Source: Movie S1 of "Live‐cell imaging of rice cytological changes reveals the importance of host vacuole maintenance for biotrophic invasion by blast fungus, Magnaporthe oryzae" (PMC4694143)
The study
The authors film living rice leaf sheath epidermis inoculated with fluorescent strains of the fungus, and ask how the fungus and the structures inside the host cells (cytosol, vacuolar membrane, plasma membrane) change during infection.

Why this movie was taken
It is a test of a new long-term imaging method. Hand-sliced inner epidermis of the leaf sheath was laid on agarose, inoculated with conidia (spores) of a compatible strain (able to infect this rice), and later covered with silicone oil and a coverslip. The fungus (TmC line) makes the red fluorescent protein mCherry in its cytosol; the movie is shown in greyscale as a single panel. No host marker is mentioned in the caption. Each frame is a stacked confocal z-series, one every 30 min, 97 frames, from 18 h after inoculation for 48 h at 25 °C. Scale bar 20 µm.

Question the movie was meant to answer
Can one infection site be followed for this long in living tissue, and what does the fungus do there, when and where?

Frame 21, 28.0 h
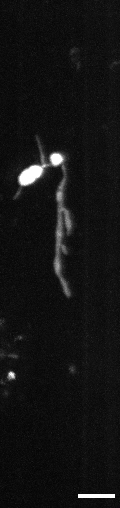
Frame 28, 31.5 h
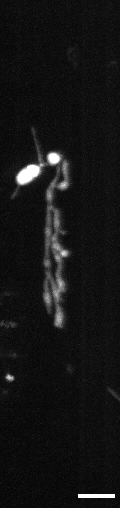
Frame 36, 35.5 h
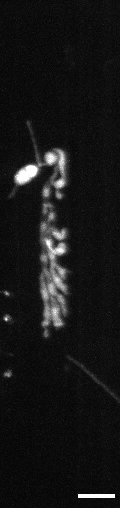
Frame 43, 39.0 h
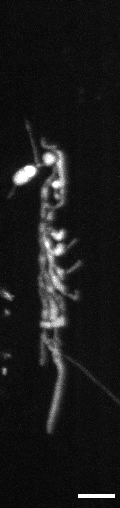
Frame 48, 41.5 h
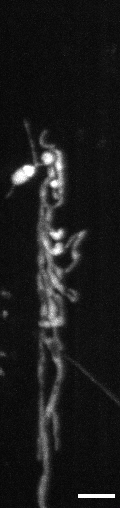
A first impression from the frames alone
The tip that reached the end wall later crossed first, and exits through different walls cluster in time. Frames and notes: the leading tip stalled at about 30 h, but its passage appears only by about 36 h. A branch reaching the same level at about 33 h passed it at 34.5 h. Lateral tips began leaving the flank from about 36 h. If each tip started its own crossing timer on wall contact, the first arrival should cross first. Inference: release may depend on a state shared by the whole cell, such as host vacuole collapse, host death, exhausted nutrients or pit-field access, or on how close each tip lies to a permissive site. Established: invasive hyphae swell and constrict at host walls before crossing, and host cells usually die as the fungus moves on.

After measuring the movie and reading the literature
First blast hypha at the wall crosses later
At two of three infection sites where order could be read, a fungal thread that reached a wall of its rice cell hours before another thread got through later than it did, so time spent waiting at a wall does not by itself decide when a thread crosses.

What cannot be tested comes first. Movie S1 has no host marker, so the moment its host cell collapsed is unknown, and none of the movies changes host death or wall sites. Cause is therefore inferred.

What is seen: the leading tip touched the end wall at 30.0-30.5 h and stayed there, swelling, until 35.5 h. A neighbouring branch reached that level at 33.0-33.5 h and passed at 34.5-35.0 h; the leader appeared beyond only at 36.0 h, at every threshold tried. Five of seven followed tips left through three sides between 34.5 and 36.0 h. One followed at 37-37.5 h and one had not left by 43 h. Clustering is loose; flank arrivals are read by eye, and a deep crossing outside the stack is not excluded.

A fixed waiting time per tip fails: delays at one wall were about 5.75 and 1.25 h. The reversal repeats in Movie S3, where a tip at the top wall from about 30 h crossed at 34-34.5 h, after a tip that reached the bottom wall at about 32-32.5 h and crossed at about 33.5 h. It is absent in S2, where order was kept. So the count is two of three testable sites.

A shared state of the cell is the best reading, with mixed support. Host collapse clearly preceded crossing in two of four marked movies: S3 (31.0 h, then 33.5 h) and S4 (33.0 h, then 34.0-34.5 h). In S2 a bump below the tip appears as host GFP is only losing structure (34.3-34.7 h), and in S5 spurs coincide with loss of the vacuole membrane; neither shows a wait after collapse. In S3 the top tip lagged the bottom one after the same collapse, so local sites must matter too. A fungal clock running in parallel cannot be excluded.

Most of this is known. The source paper says vacuoles collapse as hyphae are about to cross. PMC8248803 reports that hyphae already near the wall wait over an hour after rupture and spread at 1.3-2.5 h. It adds that the first to enter were hyphae near the wall beforehand, which counts against late arrivals generally winning. Fig. 5 was viewed; Figs 1-4 and the supplement pages were read only as captions and labels.

What is left as new is narrow: order of arrival does not fix order of crossing, at two of three sites, cause untested. I rate it a new case of a known kind.

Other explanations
1. Fixed per-tip timer from wall contact: contradicted at two sites. Delays 5.75 and 1.25 h at one wall in S1; about 4-4.5 and 1-1.5 h in S3. S2 keeps arrival order with delays of about 5.5 and 3 h, also not fixed. About 4%. A minimum transit of about 1-1.5 h remains possible.
2. Site permissiveness (pit fields): about 60% as a contributor to order, about 15% as main cause. Fits the late and non-exiting flank tips in S1 and the slow top tip in S3. Untested: no plasmodesmata marker.
3. Fungal developmental stage, biomass or nutrient exhaustion, running in parallel with host death: about 20% as main cause. PMC8248803 finds rupture and spread also track fungal nuclear stage. These movies cannot separate it from host death.
4. Projection or depth artefact in S1 (tip not truly at the wall until later, or crossed below the stack): about 7%. Against: swelling at constant y for 5.5 h; waiting tips at visible walls in S2 and S3. Raw z-stacks not available.

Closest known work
PMC8248803 (2021; opened) is nearest. Same: hyphae close to the wall before vacuole rupture, no crossing for over an hour after it, spread at 1.3-2.5 h, host death proposed as required. Differs: the passages read give no arrival times or ranking between tips. It says the first hyphae to enter a neighbour were (often) already near the wall before rupture, which speaks against late arrivals generally going first.
PMC4694143 (source; opened): links vacuole collapse and crossing; no per-tip order.
PMC4802709 (2016; opened): first-invaded cells lose viability as the fungus moves on; no tip timing.
Kankanala et al. 2007 (PMC1867340; not available): known only through the source paper's summary; its time-lapses could already contain this.
Left as new: only the arrival-versus-crossing reversal, 2 of 3 testable sites. Searches in checks showed nothing closer, in open papers only.

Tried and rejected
Drift, splice and threshold checks left the S1 order unchanged. Right passage as the left hypha curling back: it starts as a spur directly under the right tip at frame 37, before the two meet at about frame 39; unlikely, not excluded in projection. Reversal looked for in S2: absent. S4 and S5 cannot rank tips. Spread comparison of exits and delays: kept as description only, since it omits the non-exiting tip and has no proper null. The earlier claim that S2 and S5 also show collapse ending the wait was narrowed: order there is unresolved. Not run: host-collapse time in S1 (no marker), raw z-stacks, plasmodesmata sites, any test of cause.

